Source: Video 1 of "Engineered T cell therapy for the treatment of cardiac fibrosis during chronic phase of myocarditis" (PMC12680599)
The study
The authors make CAR-T cells directed at fibroblast activation protein (FAP), a marker of activated fibroblasts, and test them in mouse models of myocarditis and in human cardiac organoids. The organoids are grown from human pluripotent stem cells: embryoid bodies are taken to cardiac mesoderm with BMP-4, Activin A and CHIR99021, then treated with IWP-4 on an orbital shaker and kept in RPMI with B27 and insulin.

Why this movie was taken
It is part of the basic description of the organoids, cited before IL-17A and CAR-T cells are introduced, so this one is probably untreated, though the caption does not say so. One panel shows a single whole organoid, apparently in transmitted light, dark against a pale background. No fluorescent marker is mentioned or seen. Organoid age, frame interval, playback speed and scale are not given; there is no clock or scale bar in the frames shown.

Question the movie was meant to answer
What does the living organoid do over the recording; does its shape, outline or position change, and if so where and with what pattern in time?

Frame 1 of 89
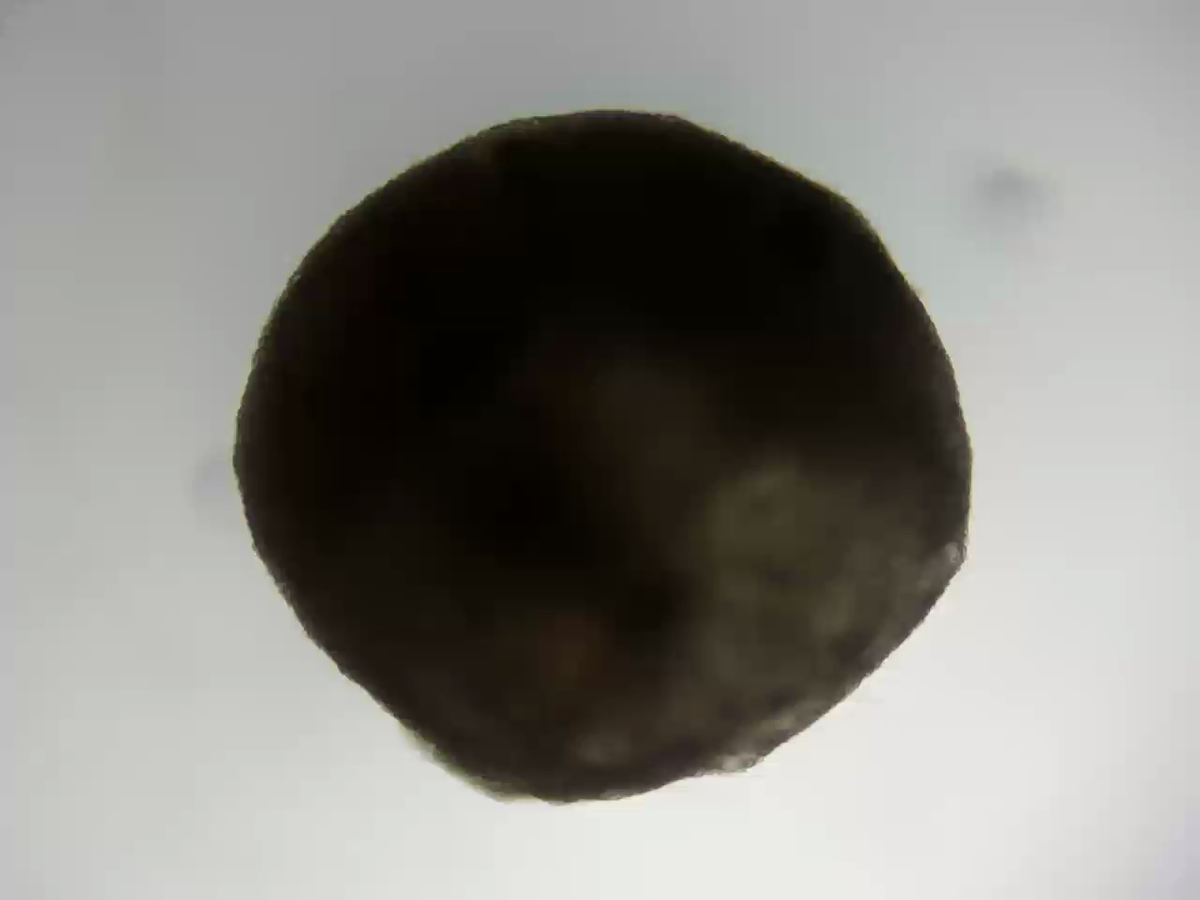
This organoid is a compact ball of human heart-lineage cells, which BMP-4, Activin A and CHIR99021 steered to cardiac mesoderm before IWP-4 blocked Wnt signalling to favour the cardiac fate. Such organoids typically contain cardiomyocytes with some stromal, fibroblast-like cells, the class that can express FAP when activated; nothing here labels either type. In other cardiac organoids, pacemaker-like cells depolarise spontaneously, gap junctions pass the action potential on, and calcium released inside each myocyte drives its sarcomeres to shorten. Cells bound by junctions and matrix then pull together, so a beat would show as a brief, repeated inward movement of the edge followed by elastic recoil. The movie can test for that, and for whether all the tissue moves or only part.

At this moment the tissue is intact and cohesive, with a continuous, rounded but slightly angular border and few signs of shedding cells. Most of it is thick and dense enough to block the light, but one sector near the margin transmits more, so the tissue there is probably thinner, looser or partly hollow; a fluid-filled cavity is possible but unproven. One still frame cannot show whether the organoid is contracted or relaxed, so this outline serves as the reference.

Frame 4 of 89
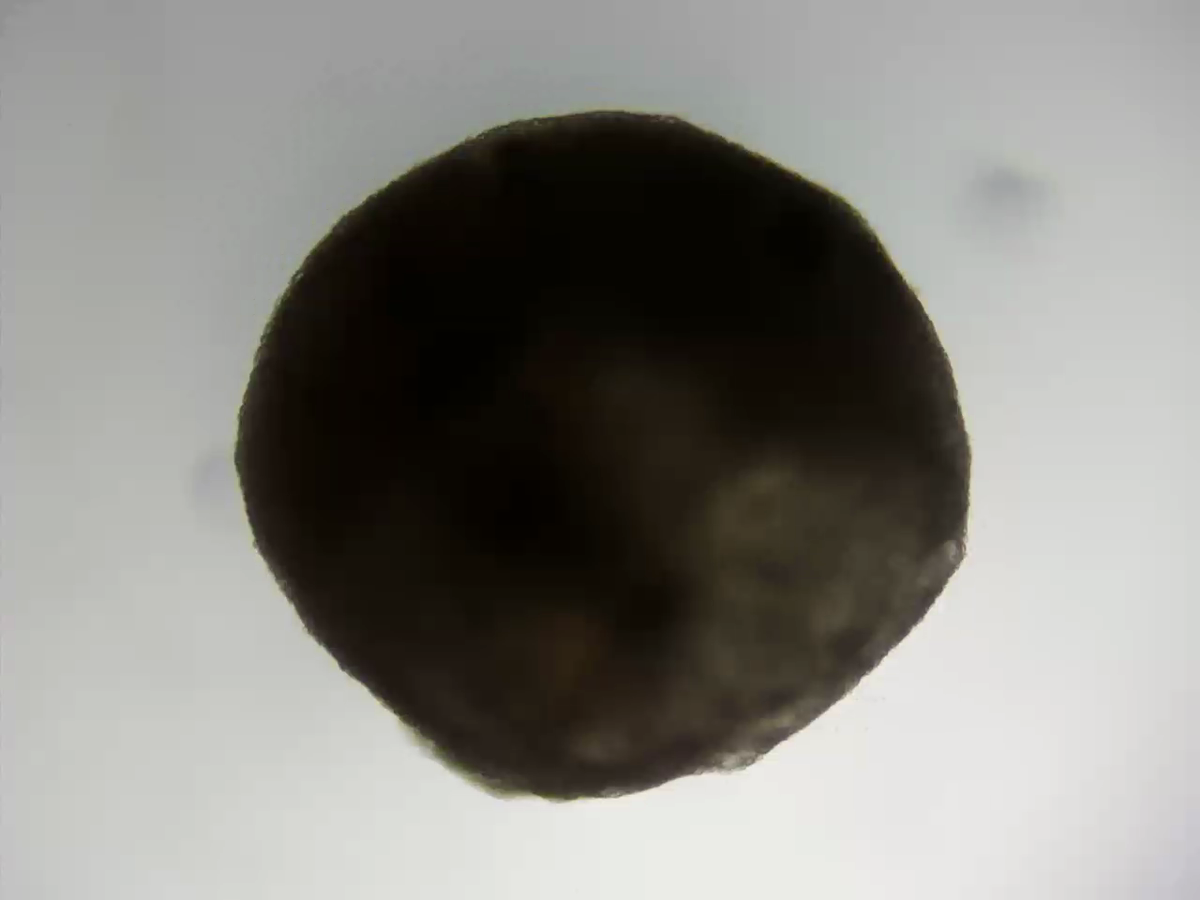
The organoid has begun to contract: its whole border has drawn inward within one frame step, shrinking the projected area by about one percent. The dense flank and adjoining pole move most, by nearly 0.4% of the diameter. The thinner sector's margin and the opposite border also move in, by roughly 0.2-0.3%. The out-of-focus specks in the medium stay put, so the view has not drifted, and a ball that merely tilted or rolled would be expected to shift one side in and the other out rather than draw in all round.

Myocytes are therefore probably shortening in much of the ball, pulling on their neighbours through adherens junctions and matrix. The larger pull at the flank and pole could mean more or better aligned muscle there, or softer tissue that yields more easily. The pale central patches barely move, so the outer tissue closes on a nearly fixed centre without cells visibly rearranging. One inward pull is not yet a beat; recoil to the starting outline and a repeat would show that.

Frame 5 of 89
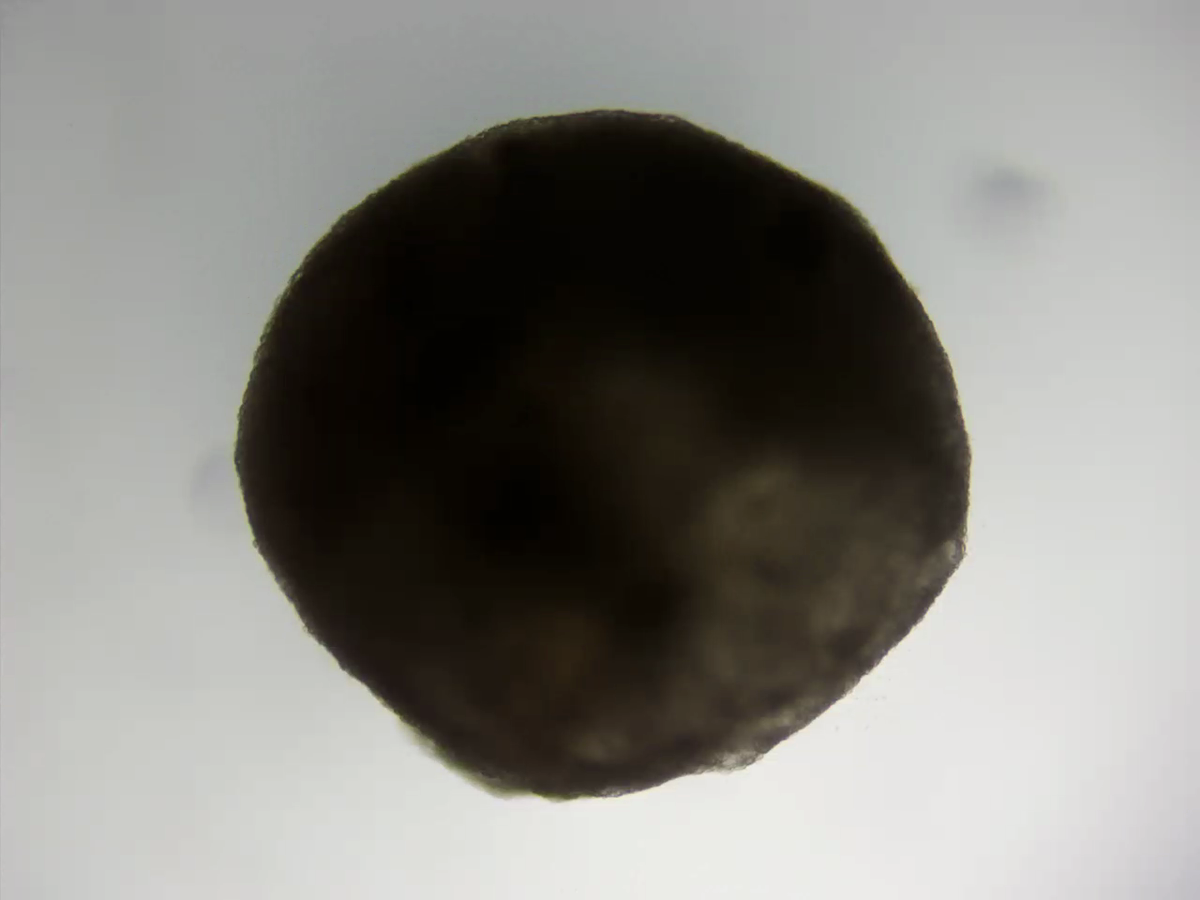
The organoid passes through peak contraction, and its regions are out of step. The dense flank and adjoining pole draw in slightly further, by about 0.1% of the diameter, to a total of about half a percent. The border opposite them already springs back by about as much or a little more, and the thinner sector's margin stays drawn in. The projected area therefore hardly changes while the deformation shifts from one side of the ball to the other.

In the flank, myocyte pull probably now nearly balances the elastic resistance of the surrounding cells and matrix, while the opposite tissue has begun to relax. That tissue may have been activated earlier, or may hold its force for less time. The flank's pull could also be tugging on it, or some rocking could add to the uneven motion. A camera that exposes the picture line by line could also offset the two sides slightly. One step cannot separate these, and recoil of the flank itself is still needed to complete a beat.

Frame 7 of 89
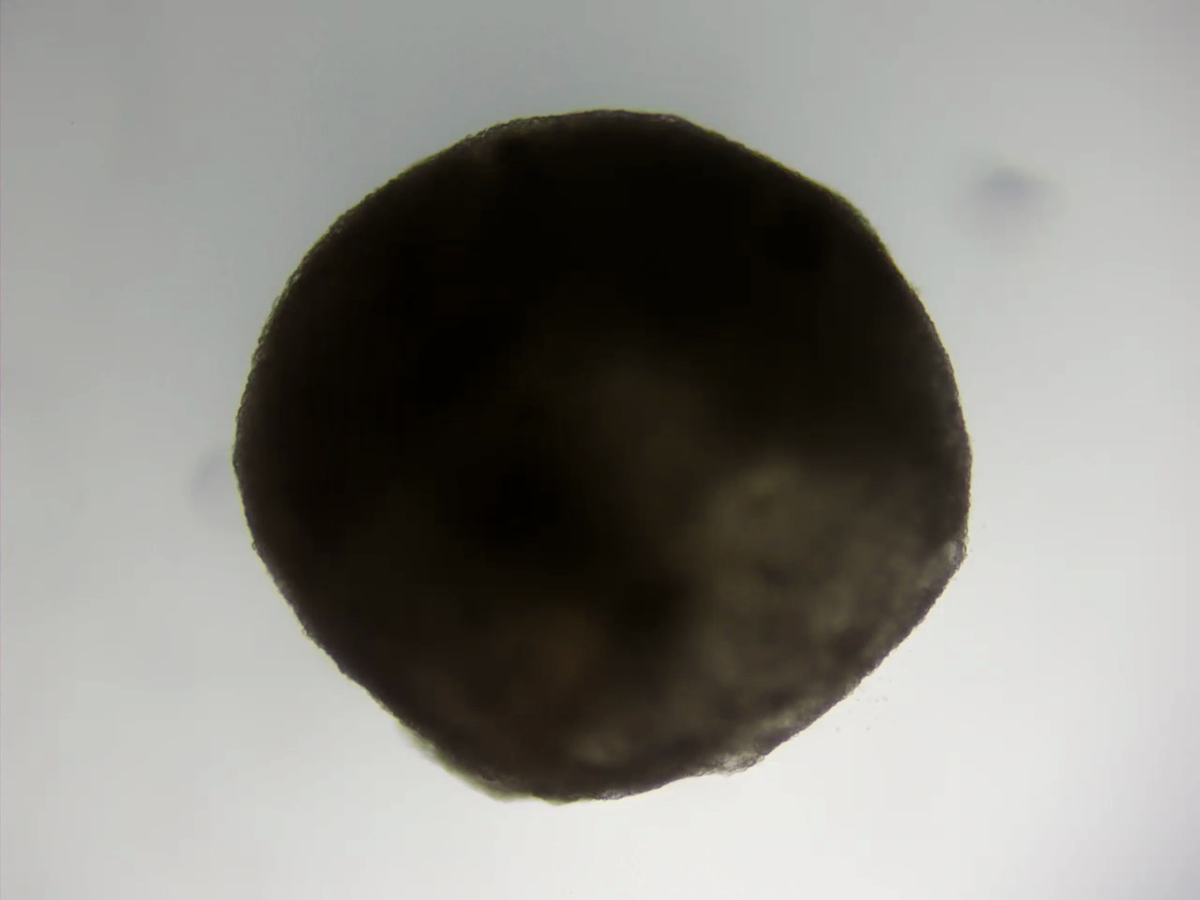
The organoid is relaxing: the dense flank and adjoining pole move back out by about 0.4% of the diameter over two frame steps and are now close to their starting line. The specks in the medium stay still, so the view is not drifting. Relaxation is uneven. The border opposite the flank is already back at rest, whereas the thinner sector's margin keeps most of its inward shift a step longer than the flank before it too begins to return. The whole outline has now shrunk and largely recovered, which makes this a contraction rather than one-way settling.

Myocytes are probably pumping calcium back into the sarcoplasmic reticulum and expelling some across the membrane. As cross-bridges detach, stretched matrix and neighbouring cells would push the border back out. The thinner sector could lag because its tissue is softer and more viscous, or because its muscle relaxes later. The pale inner patches keep their arrangement, as expected for elastic recoil. One cycle says nothing yet about rhythm; a second inward pull would.

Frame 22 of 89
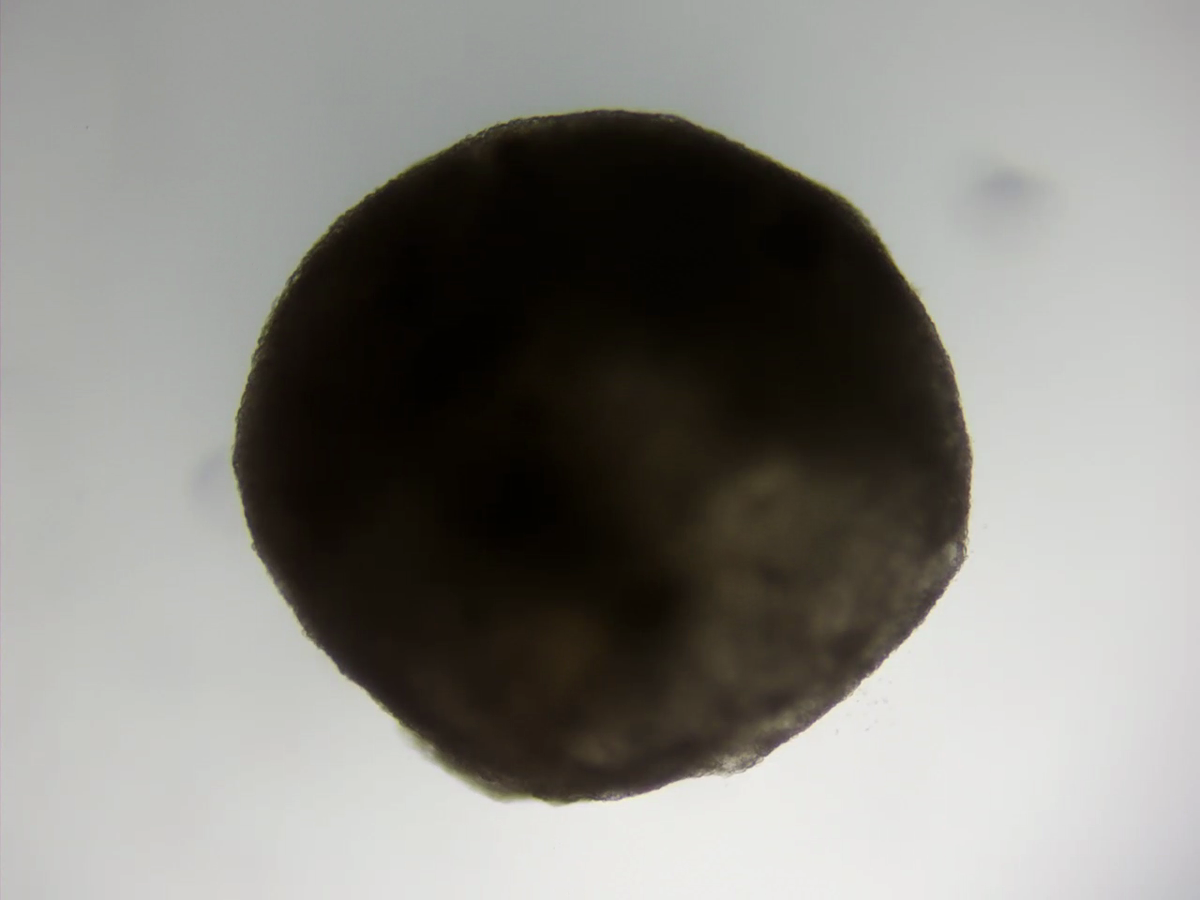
The organoid is beating spontaneously: it contracts twice more in this interval, with the dense flank and adjoining pole drawing in at about frames 11 and 17 and back at rest within about four frames each time. Together with the first pull these beats fall 6 or 7 frames apart. Each shrinks the projected area by about one percent, and each draws in the whole border, with the flank and pole moving most. The specks in the medium stay still, and shrinkage all round favours true shortening over rocking. By the end of the interval the outline and pale inner patches are back in their resting arrangement, so the tissue recoils elastically with no lasting compaction or swelling.

Before each of these pulls, the border opposite the flank moves in about one frame earlier, and it also lets go earlier. A contraction sweeping through the ball could do this, as could line-by-line camera exposure.

With no stimulus described, a group of pacemaker-like myocytes is probably setting the rhythm. In stem-cell-derived pacemaker myocytes, HCN current is present and rate responds to adrenergic drugs [PMC8245366]; immature sarcomeres and a lack of T-tubules [PMC4055054] may keep the movement small. Beats per minute remain unknown without a frame interval.

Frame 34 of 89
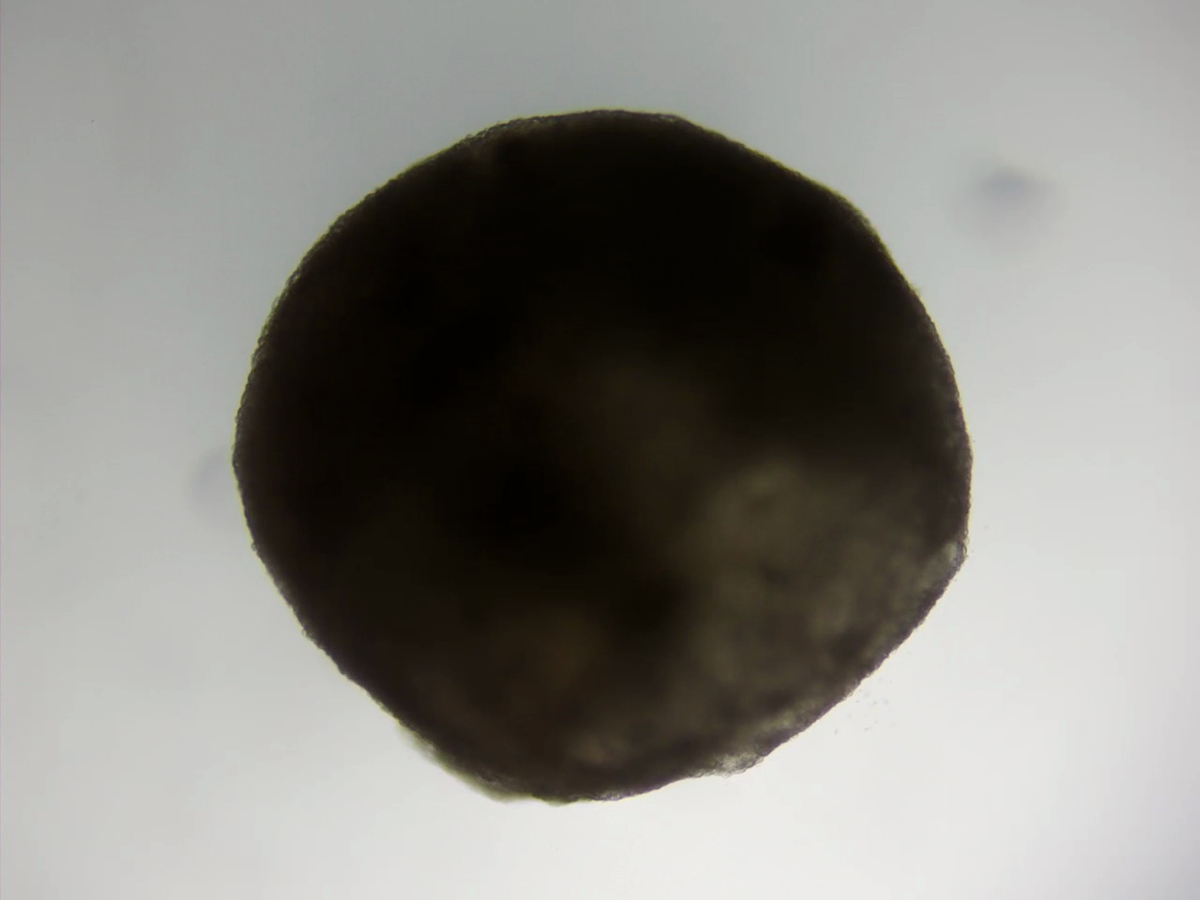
The organoid keeps its rhythm through two more beats, with the dense flank and adjoining pole drawing in at about frames 24 and 30, the same 6-to-7-frame spacing as before. Each pull again reaches about half a percent of the diameter and is led by a smaller inward movement of the opposite border. By the end of the interval the border, thinner sector, pale inner patches and ragged fringe at the pole are back in the resting state, and shedding has not visibly increased. There is no sign of lasting contracture or remodelling.

The myocytes are probably clearing enough calcium between beats for cross-bridges to detach, while junctions and matrix restore the shape. Failed calcium removal or ATP depletion could instead leave sarcomeres partly shortened and hold the border inward between beats; none is seen. The even spacing suits one dominant pacemaker region better than several competing ones. Such a short record cannot exclude slower fibroblast-driven stiffening or matrix deposition.

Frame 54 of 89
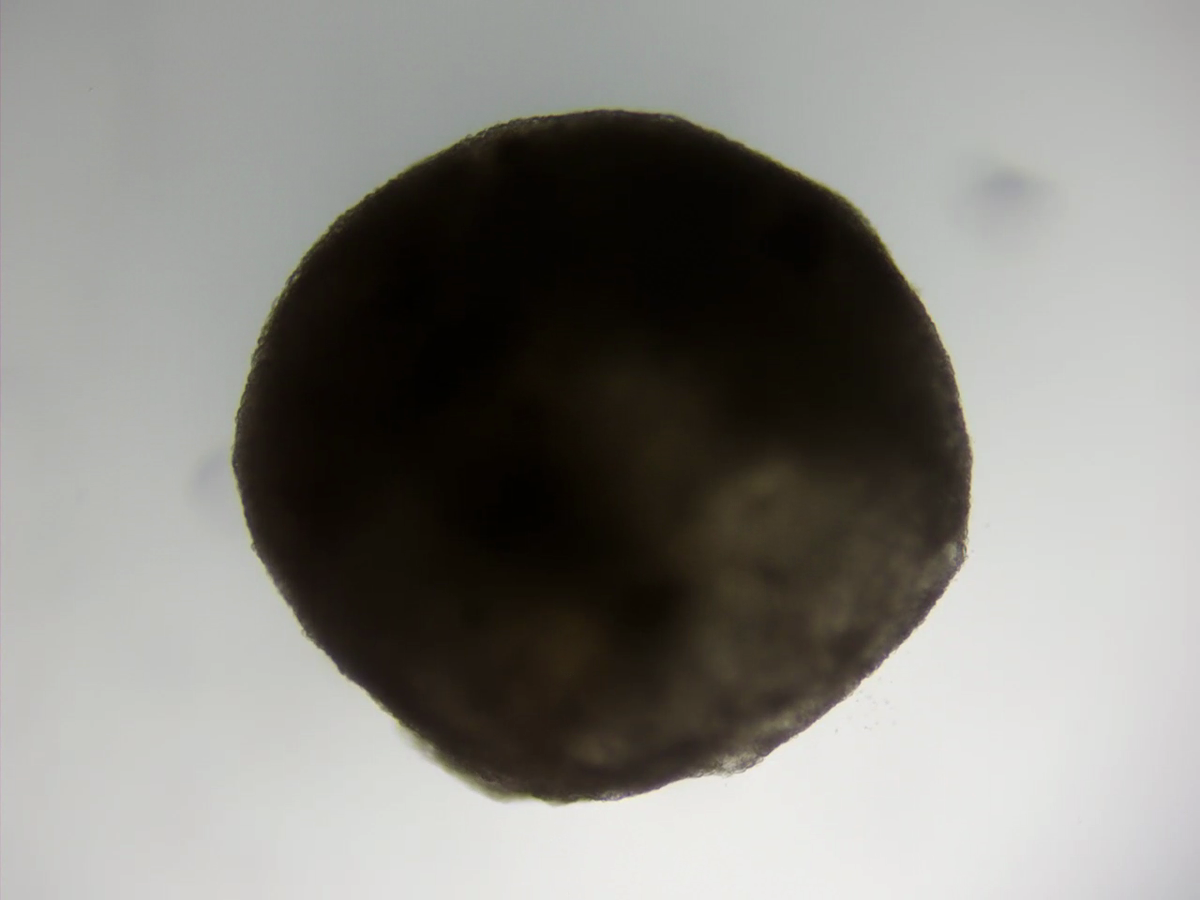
The organoid beats three more times, at about frames 37, 43 and 49, and ends the interval relaxed. Each pull is as deep as the earlier ones, close to half a percent of the diameter at the dense flank and pole, with the rest of the border moving less. In every cycle the inward step takes about one frame or less and the return takes about three. That asymmetry suits a cardiac twitch, in which calcium release recruits cross-bridges quickly and calcium removal and elastic recoil take longer; simple rocking need not show it.

Between beats the border, ragged fringe, thinner sector and inner pale patches return to their places. The ball has therefore not progressively rolled, swollen or lost cohesion, and no cavity visibly fills or empties. Calcium clearance and recoil are probably keeping pace with activation. The outline alone cannot show how many myocytes take part or how the signal spreads; that would need calcium or voltage imaging.

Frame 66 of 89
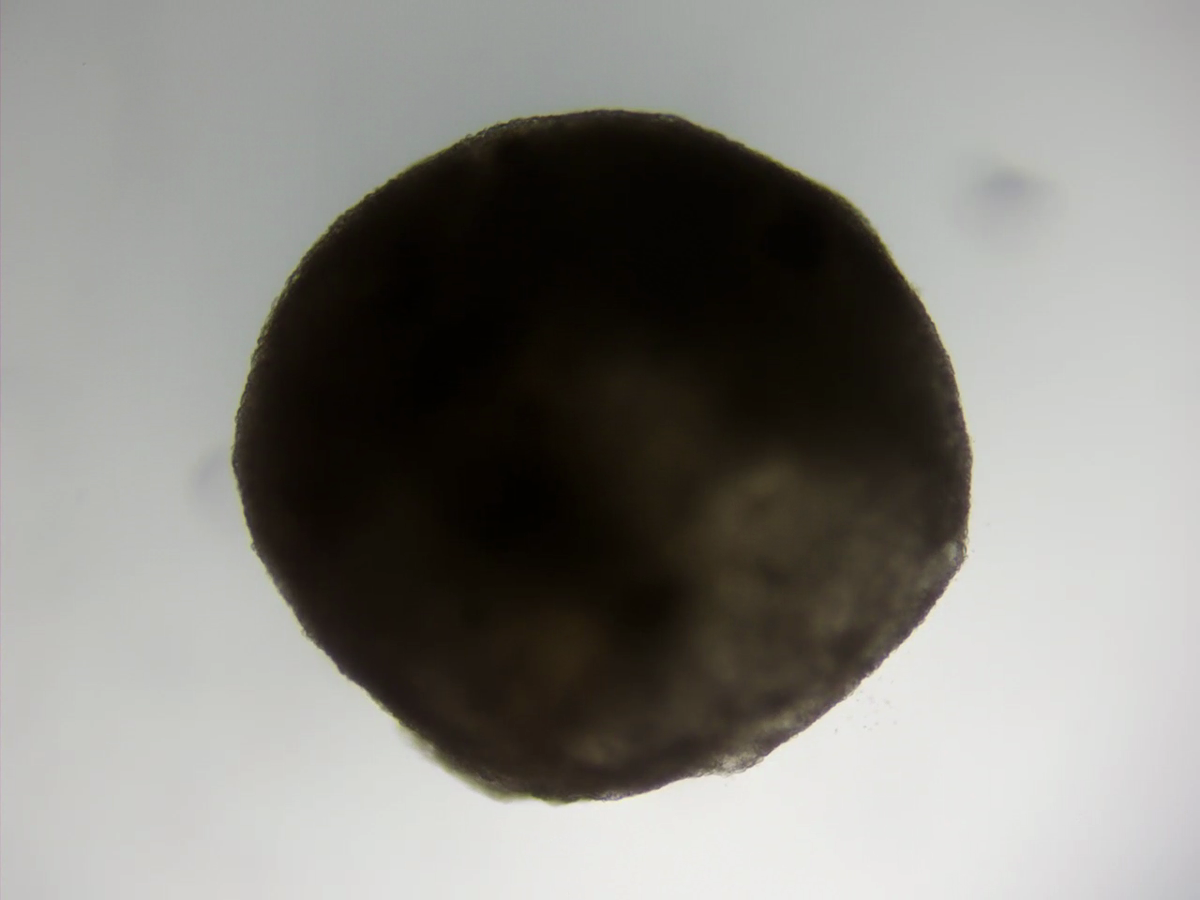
The organoid beats twice more, at about frames 56 and 62, and is back at its resting shape at the end. The thinner sector is a useful strain gauge because its internal texture is visible, and it shows that this side takes part. With each beat its margin moves inward by about 0.3% of the diameter, while the pale patches at its inner edge move only about half as far. The sector is therefore briefly squeezed toward a nearly still centre, then spreads out again. As in the first beat, it returns later than the dense flank.

Myocytes in the sector itself could be shortening, or the neighbouring pole could be pulling its rim along; motion alone cannot tell these apart or identify cell types. Its late return suggests softer, more viscous tissue or slower relaxation there. At rest the texture matches the earlier state, and the few tiny grains just outside the margin have not visibly increased, so repeated squeezing is not breaking up the tissue.

